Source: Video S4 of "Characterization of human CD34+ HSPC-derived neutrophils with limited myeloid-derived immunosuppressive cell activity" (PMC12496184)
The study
The authors grow CD34+ cells from G-CSF-mobilized human blood in serum-free Stemline II (SL-II) medium, with G-CSF throughout, select CD16+ cells with magnetic beads, and compare them with neutrophils from healthy donors' blood in form, molecular content and function.

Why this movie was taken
It is part of the motility tests. Unmodified SL-II CD16+ cells were lined up on a 5-micron Taxiscan chip at 37°C on uncoated glass, and the chemoattractant fMLP was added. Companion movies show cells in medium alone and blood neutrophils. Single transmitted-light view, no fluorescent marker; two horizontal lines border a central band, with dark curved areas above and below. The paper does not say which side received fMLP. One image every 30 s for 1 h (121 frames). No scale bar or clock.

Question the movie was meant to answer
Do the cultured cells move when fMLP is present, and if so, how and in what direction?

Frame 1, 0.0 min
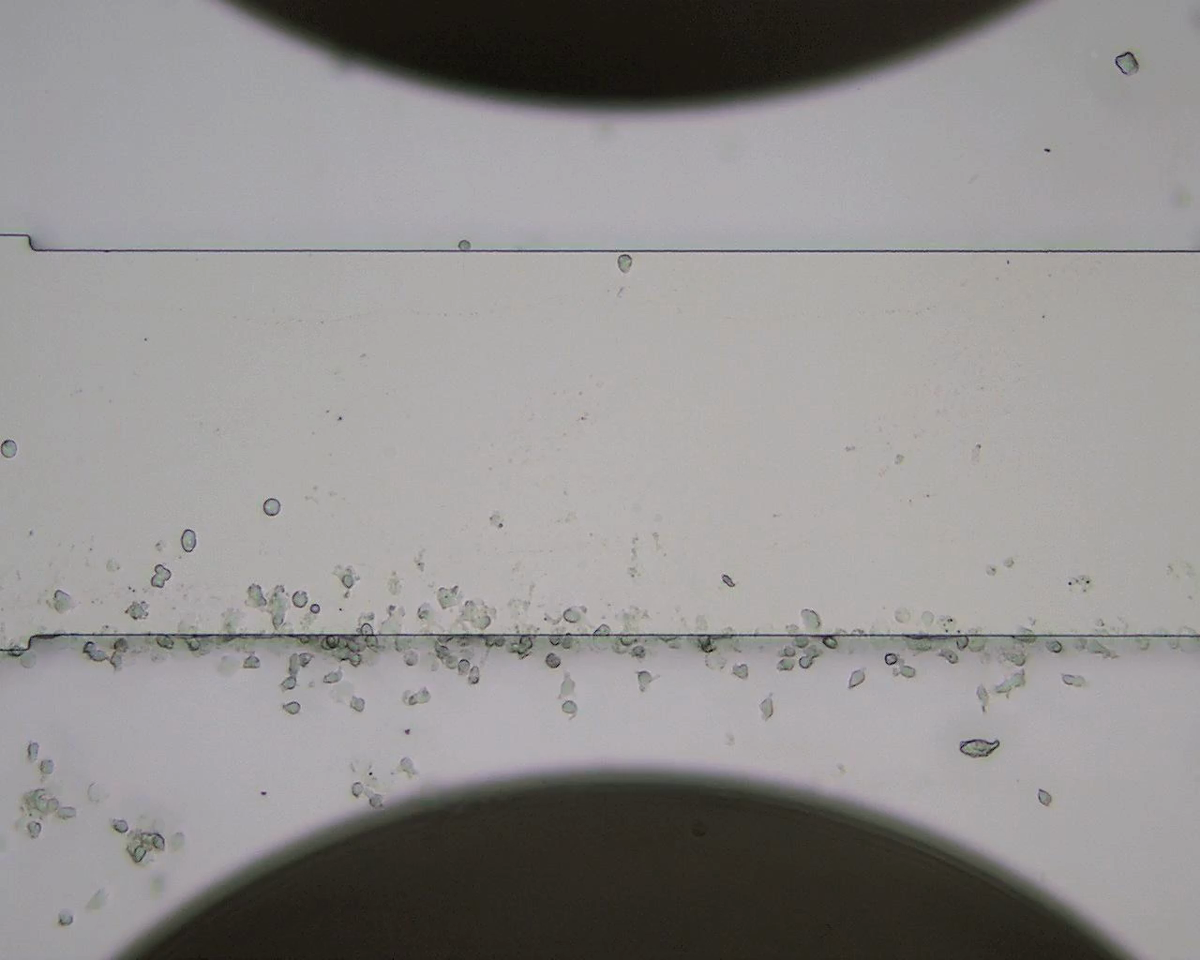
These are human neutrophils grown from CD34+ progenitors, waiting at the entrance to a gap about 5 microns high, shallower than a rounded neutrophil, so a cell must flatten to crawl through. In blood neutrophils, fMLP, a bacterial-type formyl peptide, binds the receptor FPR1. Gi signalling through PI3K and Rac then drives actin polymerization at the front, while RhoA and myosin contract the rear. A gradient biases where the front forms, giving chemotaxis; uniform stimulation can give random crawling, or chemokinesis. The experiment asks whether culture-grown CD16+ cells have assembled this machinery and can steer with it.

At the start, most cells crowd along the lower border of the central band, and the channel beyond is nearly empty, so there is a clear starting line. If the gradient follows the usual layout, fMLP probably lies across the band, but this is not stated. The population is already mixed: some cells are smooth and round, while others along the edge are pale, spread and ragged, or drawn out with a tapered end. This suggests adhesion to the uncoated glass and early polarization, though squashing or damage during loading could look similar. The few cells already inside may have been carried in during loading; one frame cannot show migration.

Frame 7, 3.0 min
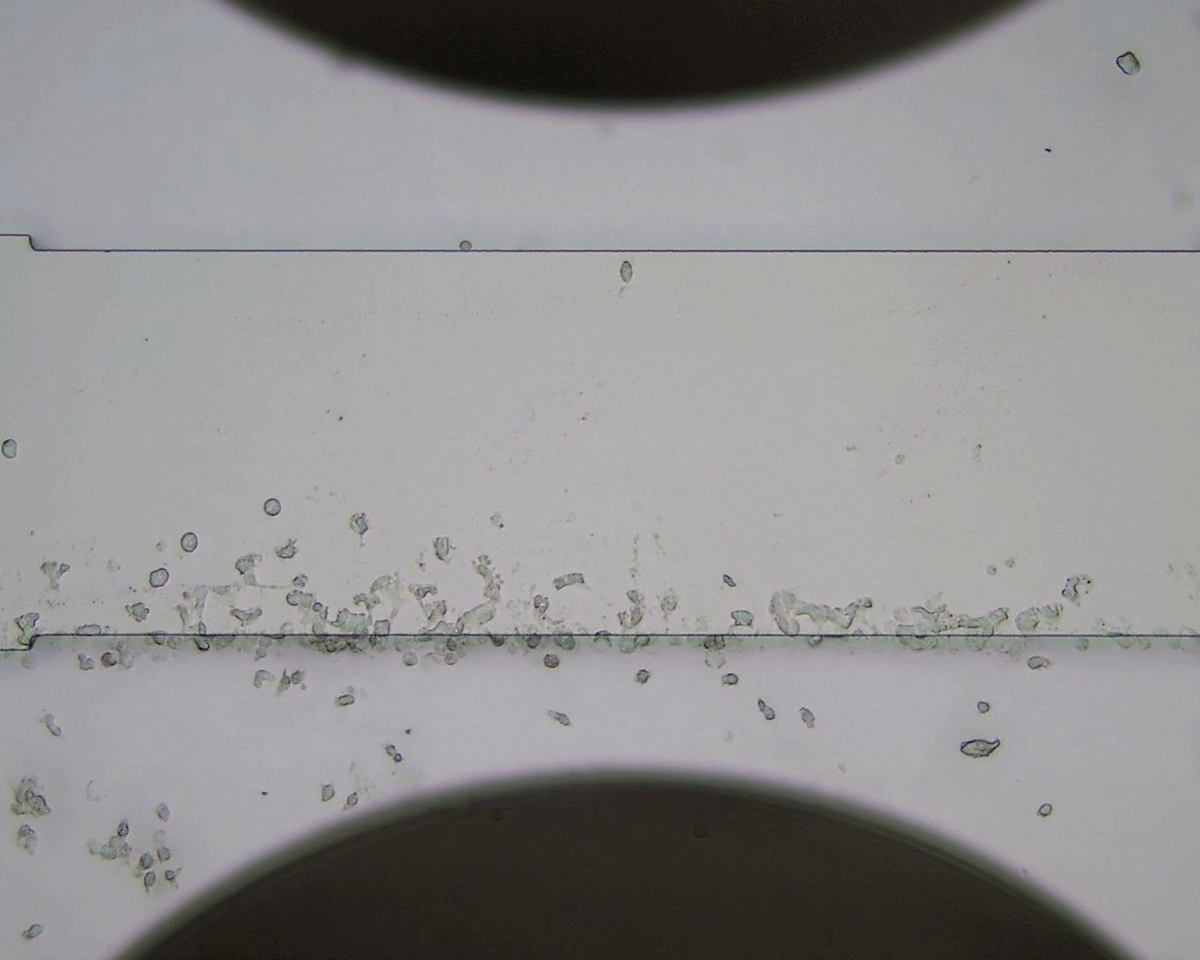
The cultured neutrophils are now crawling: many along the loading edge have squeezed into the gap and are advancing away from it. Their ragged, broad fronts change shape every half minute, as expected if Rac-driven actin is repeatedly rebuilding a leading lamella. One leading cell moves fairly steadily, covering roughly two cell widths in about 2.5 minutes. Because smooth round cells nearby stay in place, bulk flow is an unlikely cause; those cells may be unresponsive, immature or non-viable. The changing outlines also make damage a poor explanation for most of the ragged shapes noted at the start.

Some entering cells remain joined by thin strands or contact each other in chains, probably through adhesions that have not yet released. The net advance into the band fits chemotaxis, but cells starting at one edge would also spread into empty space by random crawling. Cells outside it also change shape and their clumps loosen, so motility is not confined to the gap.

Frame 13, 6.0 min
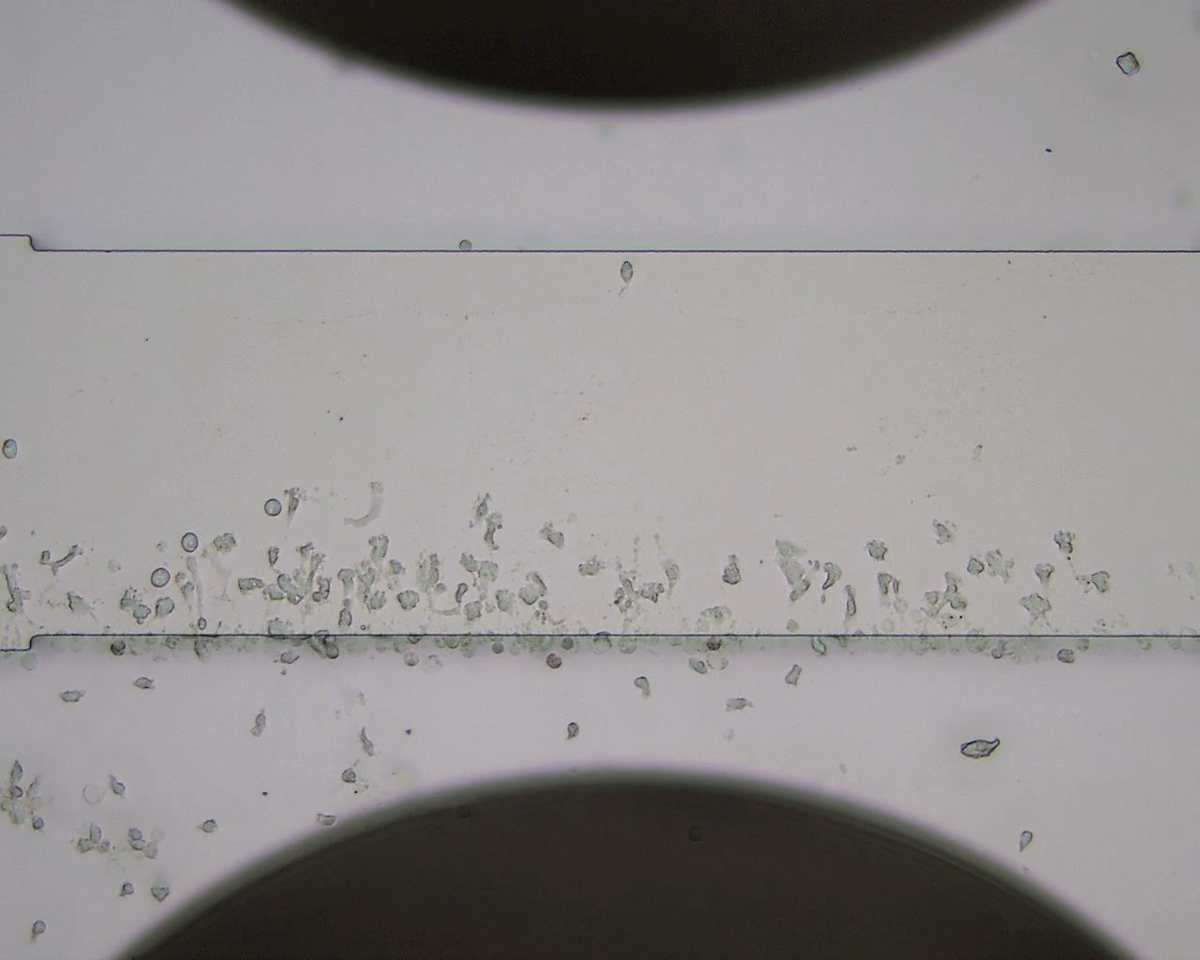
The neutrophils are dispersing into the gap as single crawlers. On both halves of the edge, the packed chains of 3 min have broken into separate cells with ragged fronts or tapered rears, and a long strand between two cells is gone, so adhesion between cells is giving way. Release from the glass is less complete: near the entry edge some cells already draw out long pale tails from fixed feet, as expected if frontal actin growth outruns rear contraction or detachment. One cell gains about three cell widths in 3 minutes and draws level with a smooth round cell that has not moved, again arguing against bulk flow.

Speed varies: the foremost cell nearly stalls after 3.5 min, then flattens into a pale crescent by 5.5 min. It has probably spread a broad lamella without net traction, though damage is possible.

Outside the gap, tapered cells crawl in mixed directions, one away from the band and another sideways. These cells are therefore motile without a shared heading there, whereas net displacement in the gap is inward. A gradient confined to the gap would explain this, but crowding at the edge could also favour entry into the empty space.

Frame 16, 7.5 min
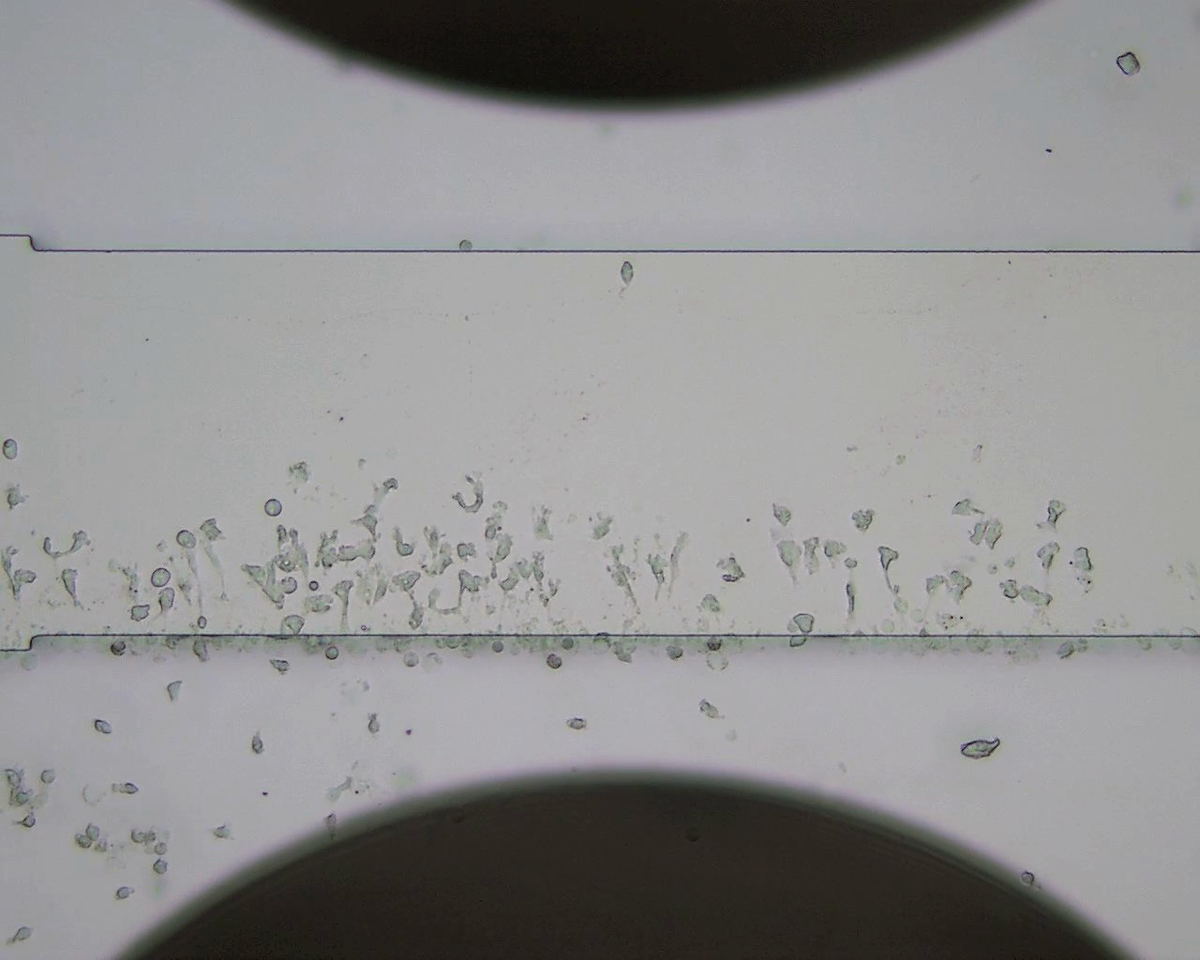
The cultured neutrophils keep extending and pulling forward, and inside the gap most net steps still point inward. One gains roughly two cell widths in 1.5 min, and a ragged cell now passes the smooth round cell beside it, which has not moved.

Several more cells trail long pale tails back toward the entry edge. On this uncoated glass, adhesion probably outlasts myosin contraction at the tail in these cells. One leading cell has bent into a horseshoe with both arms pointing inward, probably two actin-rich fronts competing for one body. The pale crescent has a compact, dark tip but little net advance; it may be repolarizing, though a neighbour touching it clouds this.

Recruitment continues: one cell outside reaches the border and crosses it within this interval. Another farther out crawls away, so headings there remain mixed. Chemotaxis is still plausible, but crowding and random entry are not excluded.

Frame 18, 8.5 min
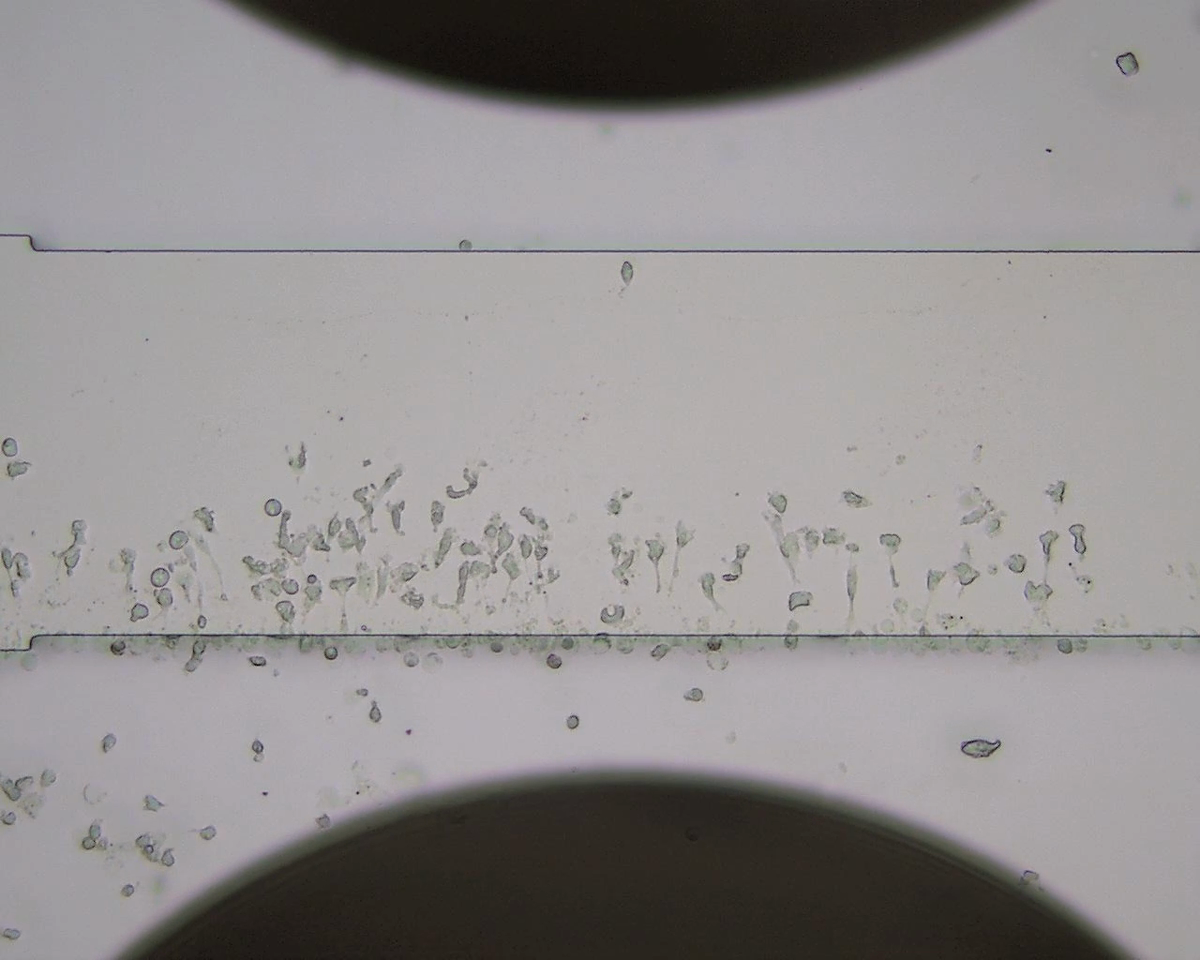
The neutrophils are still choosing fronts and pulling their bodies inward, with the pace set partly by how firmly each tail holds. In this minute several cells along the entry side gain about one cell width, while broad-fronted cells with tails stretched toward the entry edge gain much less. That fits slow rear release on uncoated glass, though the tethers could also be pale membrane left behind.

The leading horseshoe is becoming lopsided: the ragged arm away from its blunt end now reaches farther inward. One front is probably beginning to outcompete the other. The spread, ragged cell ahead of the stationary smooth round cell narrows into an elongated body with fine inward projections, suggesting repolarization.

Another cell squeezes across the border, flattening and then curving into a horseshoe with both arms inward. Outside, one cell briefly extends a thin process toward the gap but rounds up without advancing; others move toward or away from it. Inward bias remains clearest inside the gap, but the cause is unresolved.

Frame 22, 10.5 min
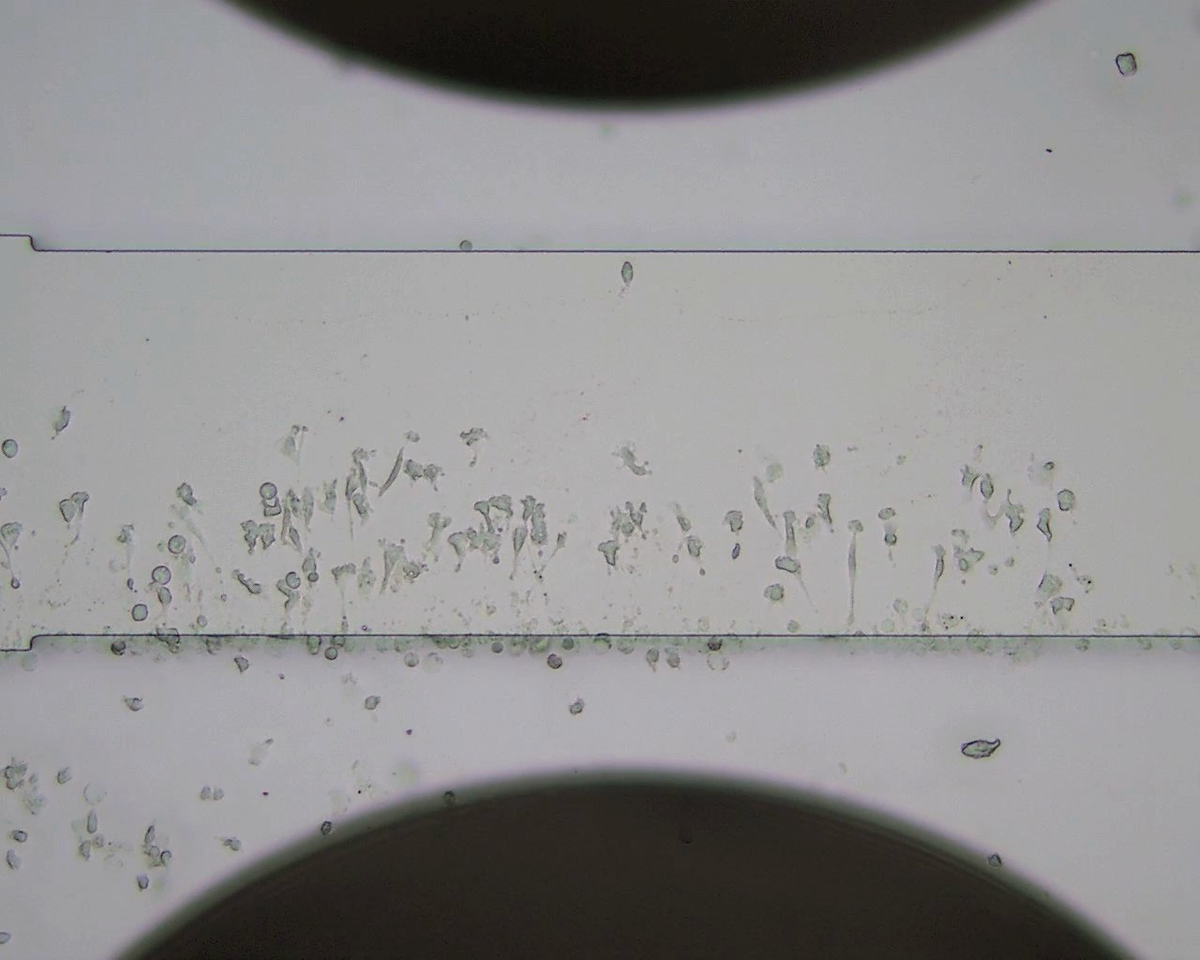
The neutrophils are resolving competing fronts into single ones and gaining speed as they do. The leading horseshoe collapses to one ragged front with a tapered rear and moves about three cell widths inward in 2 min, so the lopsidedness at 8.5 min did end with one arm winning. The horseshoe near the entry edge also becomes a broad-fronted wedge and advances about as far. Probably the stronger Rac-actin front suppresses its rival through membrane tension or competition for shared components. By contrast, a broad-fronted cell tethered to the edge hardly gains, supporting slow tail release as a brake.

One smooth round cell shifts inward with a crawler pressed against it, while others stay put, suggesting contact pushing rather than flow. Beside one that stays, a ragged cell crawls obliquely inward.

Outside, several isolated cells now approach the gap, and one reaches its border. Crowding cannot easily explain these headings, so chemoattractant sensing gains modest support, though random turning remains possible.

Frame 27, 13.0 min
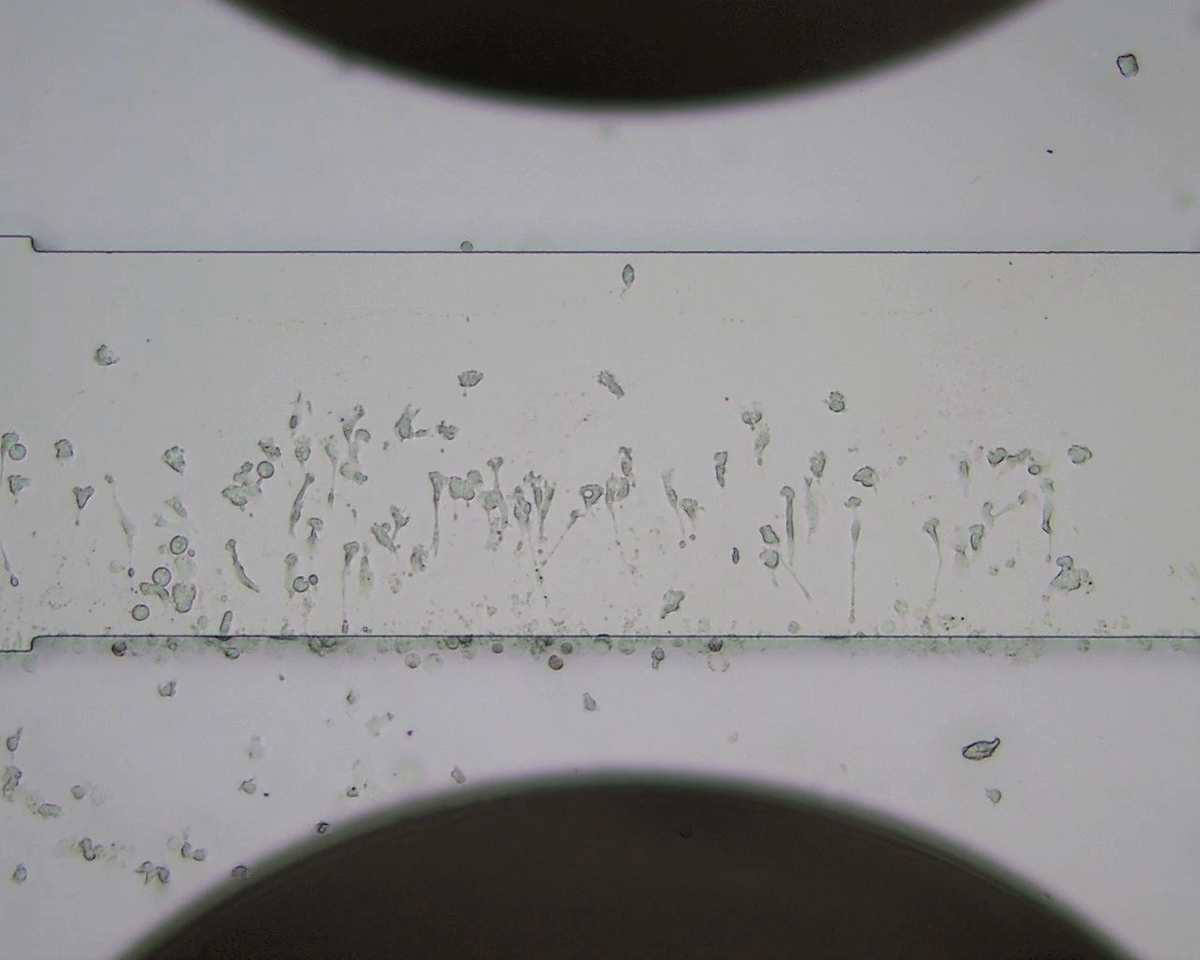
The cultured neutrophils are separating into fast, free crawlers and slower, tethered ones. Several leaders stay compact with only short tails, and each gains three to five cell widths inward in 2.5 min. If this gap has the 260 µm length given for the same type of chip [PMC5374612], a round cell here is about 11 µm wide and these leaders make roughly 14 to 21 µm/min, comparable with the moving blood neutrophils in the companion movie that appears to show them with fMLP. Behind them, several cells have heads that gain only about one cell width while their tails lengthen from nearly fixed anchor points near the entry edge. Their fronts keep pushing, so the deficit is probably in adhesion release or RhoA-myosin contraction at the rear.

The smooth round cell touched by a crawler shifts inward, then stops by about 12 min as neighbouring crawlers move alongside. Other round cells stay put, which favours pushing over flow.

Recruitment continues, with new cells just inside the border. Outside, one isolated cell crawls about three cell widths straight toward the gap, but others move sideways or away. Inside, a few trailing cells also lie sideways. Directed sensing gains a little support; random motility remains possible.

